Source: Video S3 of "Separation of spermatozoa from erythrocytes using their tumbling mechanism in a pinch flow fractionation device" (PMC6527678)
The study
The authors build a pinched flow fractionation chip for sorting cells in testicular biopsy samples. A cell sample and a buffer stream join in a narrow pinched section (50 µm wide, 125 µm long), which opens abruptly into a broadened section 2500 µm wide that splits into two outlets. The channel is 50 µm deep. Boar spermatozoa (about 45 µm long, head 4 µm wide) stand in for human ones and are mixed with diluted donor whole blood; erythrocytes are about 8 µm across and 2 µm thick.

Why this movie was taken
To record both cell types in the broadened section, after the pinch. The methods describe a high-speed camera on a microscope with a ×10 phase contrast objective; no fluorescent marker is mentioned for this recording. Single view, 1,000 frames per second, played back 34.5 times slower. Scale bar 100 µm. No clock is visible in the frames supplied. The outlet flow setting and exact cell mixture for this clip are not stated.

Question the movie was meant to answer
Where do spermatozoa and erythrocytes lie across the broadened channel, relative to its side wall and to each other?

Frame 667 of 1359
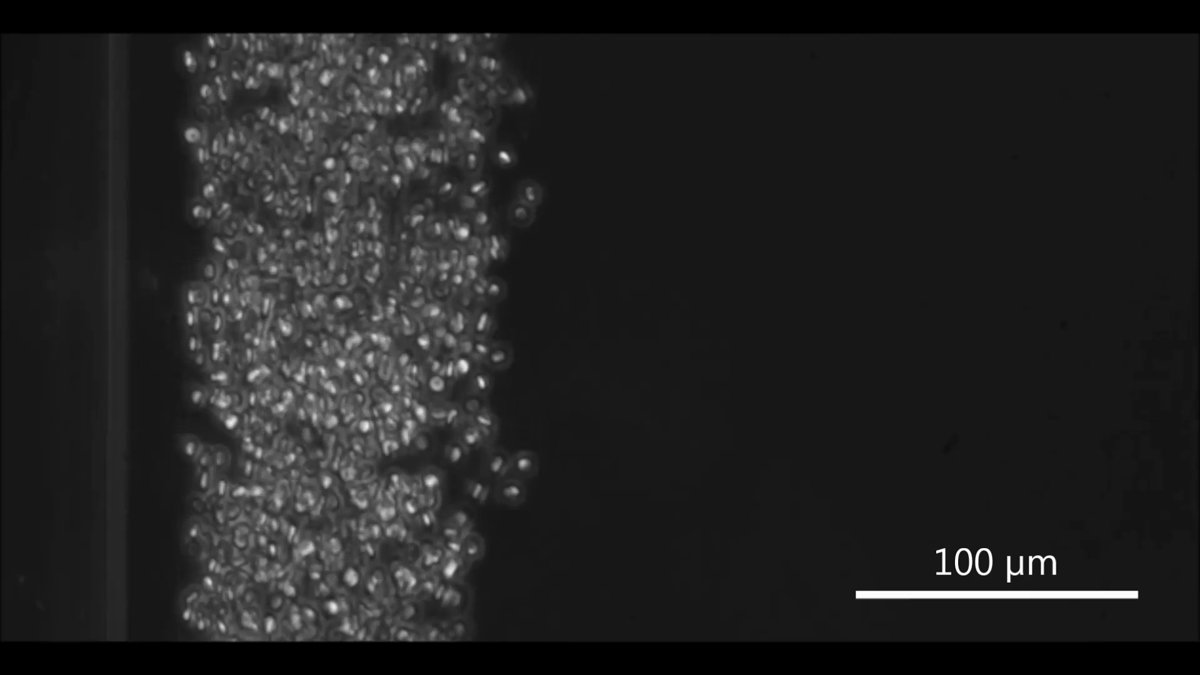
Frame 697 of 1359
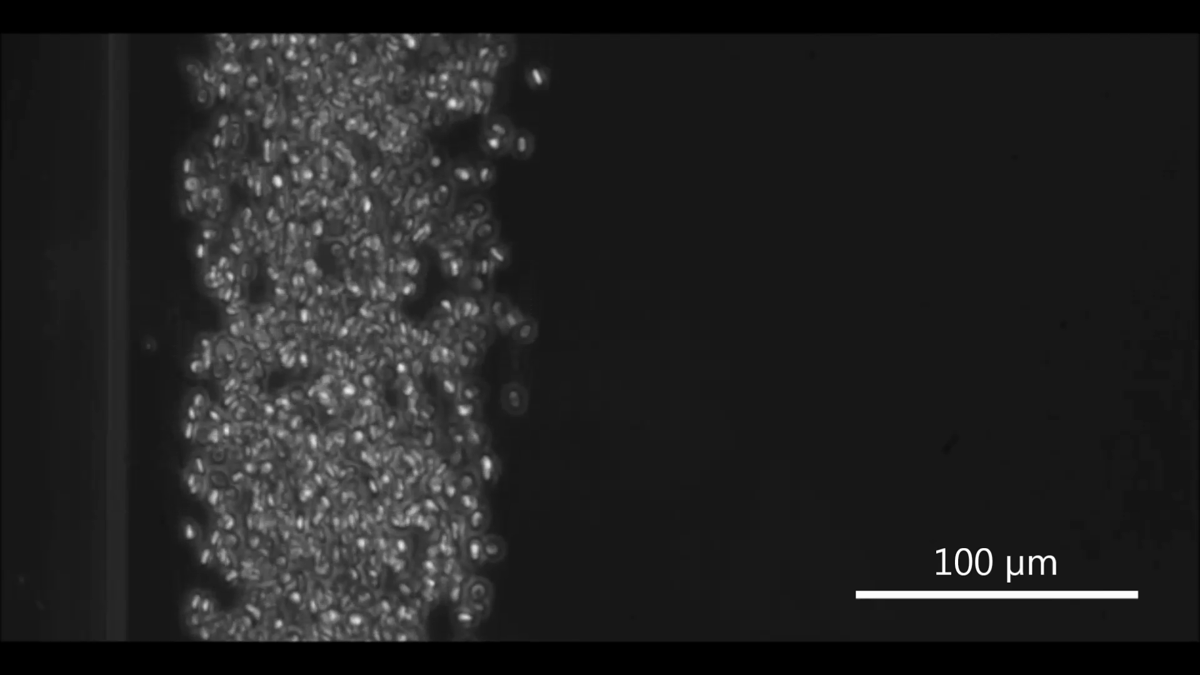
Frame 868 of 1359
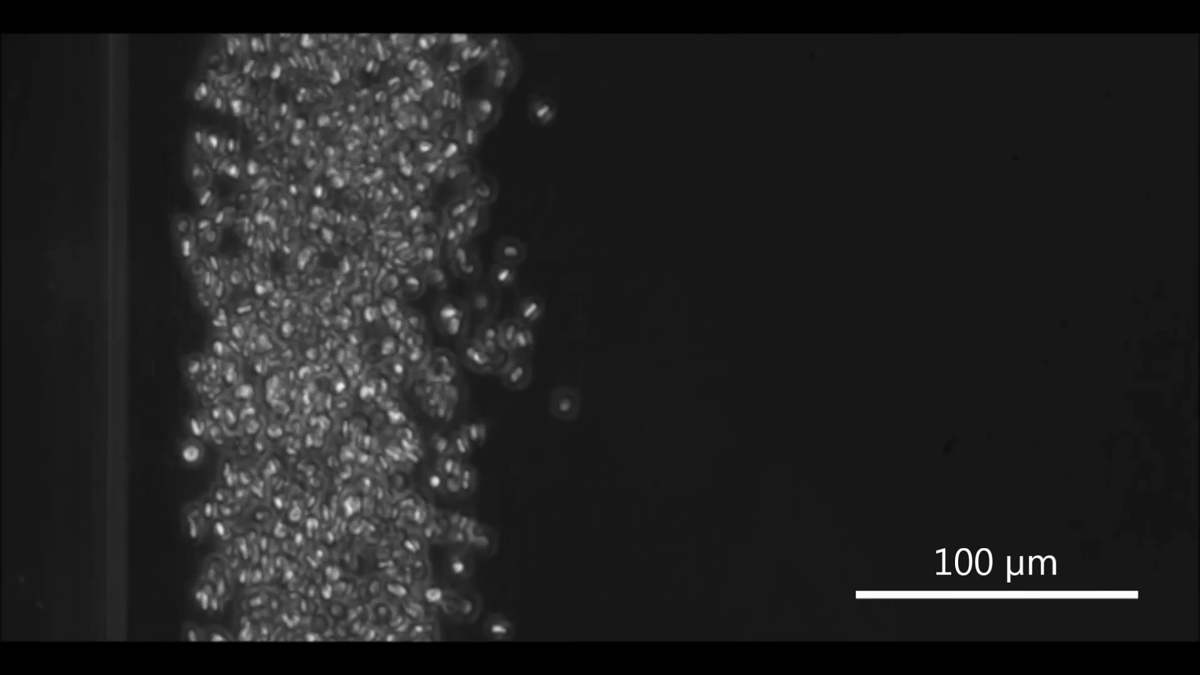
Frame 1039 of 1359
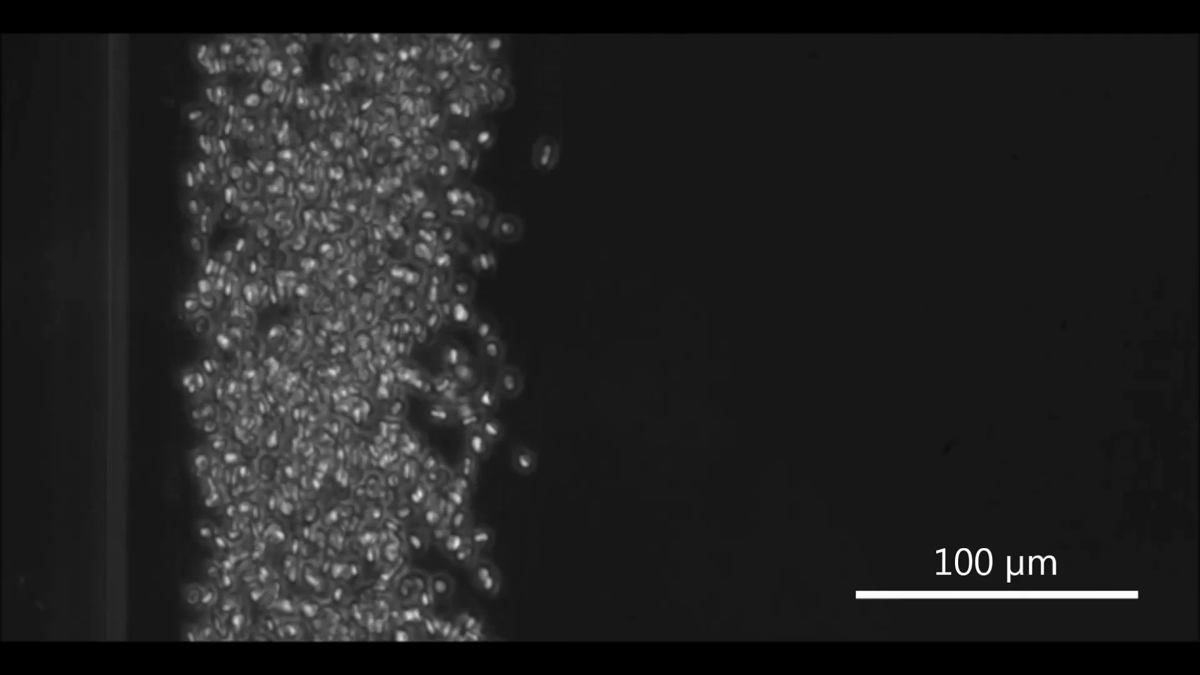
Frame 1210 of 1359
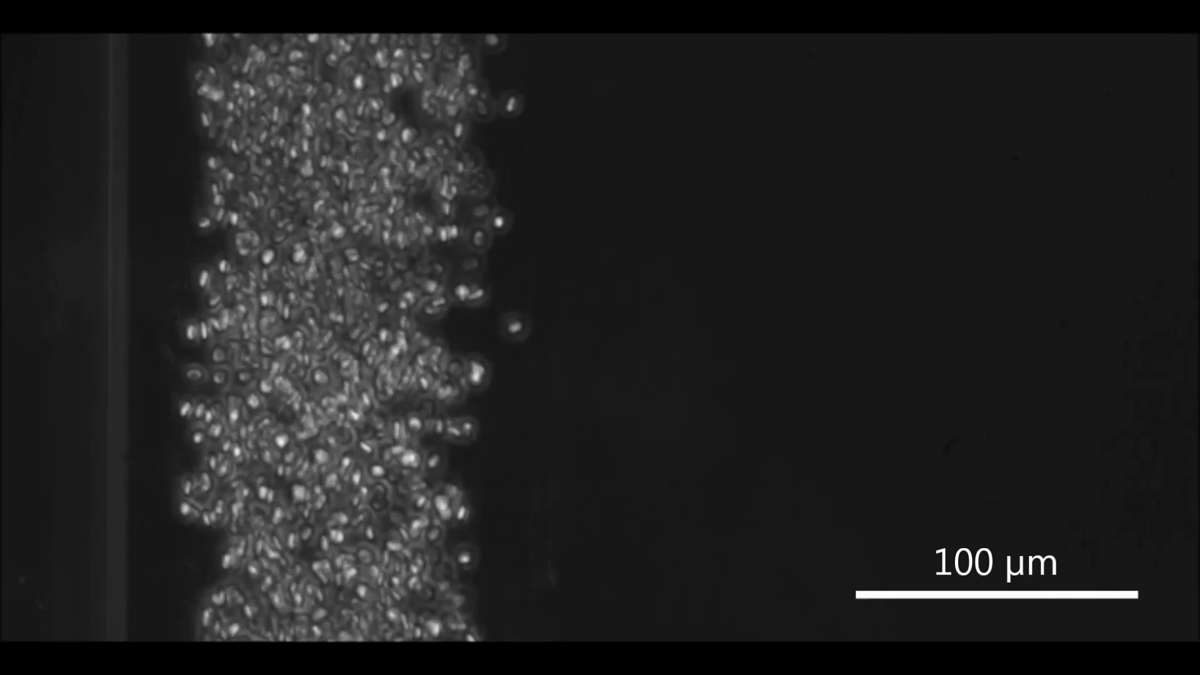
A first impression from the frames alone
Probable spermatozoa run outside the erythrocyte band, as if far larger than their 4 µm heads. Seen: three faint or trailing bodies pass at 193-183, 206-198 and 195-185 µm, while the main erythrocyte band ends near 125-140 µm and its stragglers near 165 µm. Established: pinched flow places particles by how close their centres can come to the pinch wall. A spermatozoon travelling aligned, with its narrow head along the wall, should therefore lie within or inside the erythrocyte lanes. Inference: if these are spermatozoa, they keep their centres much farther out than head width allows, most simply because the long cell tumbles or lies tilted in the pinch and its flagellum sweeps out space. Identity is probable only, since no head joined to a flagellum is sharply resolved.

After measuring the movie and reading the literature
Sperm ride outside the red cell stream
Three faint bodies, probably including sperm, pass farther from the channel wall than any red blood cell tracked in this clip, which is what the source paper itself reports and explains by the long cells turning as they leave the narrow section.

What cannot be tested comes first. No label marks sperm in this clip, no head with a flagellum is resolved, and the pinch is out of view. Identity and mechanism are therefore inferred, and the circled stills of Fig. S2 that could settle identity would not open.

Pinched flow sorting presses cells against one wall of a narrow channel and then lets the streamlines fan out, so small differences in how far a cell's centre sits from the wall become large. On head width alone, sperm should run inside the red cells. The first reader saw faint bodies outside them.

The bodies are there. Three of five pass at 191-212 µm from the wall; the other two, at 149-162 µm, overlap the red cell stragglers. Red cells fall to half occupancy at 132 µm, and none of 16 tracked stragglers entered beyond 169 µm. The long streaks are compression residue, left by red cells too, but the bodies survive codec refreshes. Their speed, about 2.8 mm/s where well fitted, lies inside the red cell range and does not set them apart. Four of five are dim pairs of spots. The fifth, C, has a core nearly as bright as a red cell with a faint pair 24 µm behind, and may be a red cell travelling with a sperm.

In Video S2, the authors' arrow tip stays outside the red cells' 10% edge at all 15 sampled frames; the cell itself was seen only by eye. In Video S1, four of four sperm leave oblique or perpendicular to the flow, by two routes. Two keep the head near the wall while the tail swings outward. Two already have the head off the pinch wall or tilted, and leave head outward. The first reader's 'tilted in the pinch' thus fits two of four, and my earlier correction is withdrawn. I put sperm displaced by their length at about 80% for most of these bodies.

All of this is the paper's own result. The text, Fig. 1, Fig. 2 and this movie's caption report the position, the overlap and the turning; Figs 3 and 4 show the outlet consequence.

One measurement sits awkwardly. Roughly 4,600 or more red cells pass (estimate), so a 2.5% mixture would carry over 100 sperm, yet five candidates show. The clip's mixture is not stated, and recoveries in Fig. 3 argue against most sperm being hidden in the band. The sight is real and ordinary for this device, so interest is low.

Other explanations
1. Leukocytes or other larger blood cells, or cell pairs, about 12%. For: leukocytes were not classed separately in the paper; C's core is nearly as bright as a red cell. Against: A, B, D, E are far dimmer than any tracked red cell. C may be a red cell travelling with a sperm; not settled.
2. Out-of-focus red cells or debris, about 8%. For: dim, blurred, speed within the red cell range; D and E share the stragglers' lane. Against: no tracked red cell entered at 170-190 µm.
3. Compression artefact: rejected for the bodies, accepted for the long trails.
4. Swimming: unlikely; the bodies go with the flow and the paper worked at room temperature to prevent it.
5. Selection: sperm inside the dense band cannot be seen, so 'sperm run outside' is not measured here. One dim body about 1.8 µm wide ran at 11-12 µm from the wall (frames 574-811); platelet or debris is likely, unproven.

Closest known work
PMC6527678 (source, opened): same movie, same lateral order, same explanation, with distributions and bead controls. Nothing is left as new.
PMC8042033 (opened at passages): inertial sperm recovery; says pinched flow depends heavily on cell shape at the junction; different device, no lane measurement in the passages read.
PMC6906121 (opened at passages): review of pinched flow placement by diameter.
Liu et al., known only through the source's citation, not opened: pinched flow of sperm and epithelial cells with poor sperm focusing.

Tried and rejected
Long trails as flagella: rejected, red cells leave them too. A speed signature for the faint bodies: none, ranges overlap. Inward drift as cell behaviour: rejected. My first-draft claim that S1 sperm lie flat in the pinch and turn only at the exit: held for 2 of 4, withdrawn. Automatic tracking of the S2 sperm failed (locked onto the arrow). A width measurement failed on memory and was redone. Supplement pictures could not be opened.

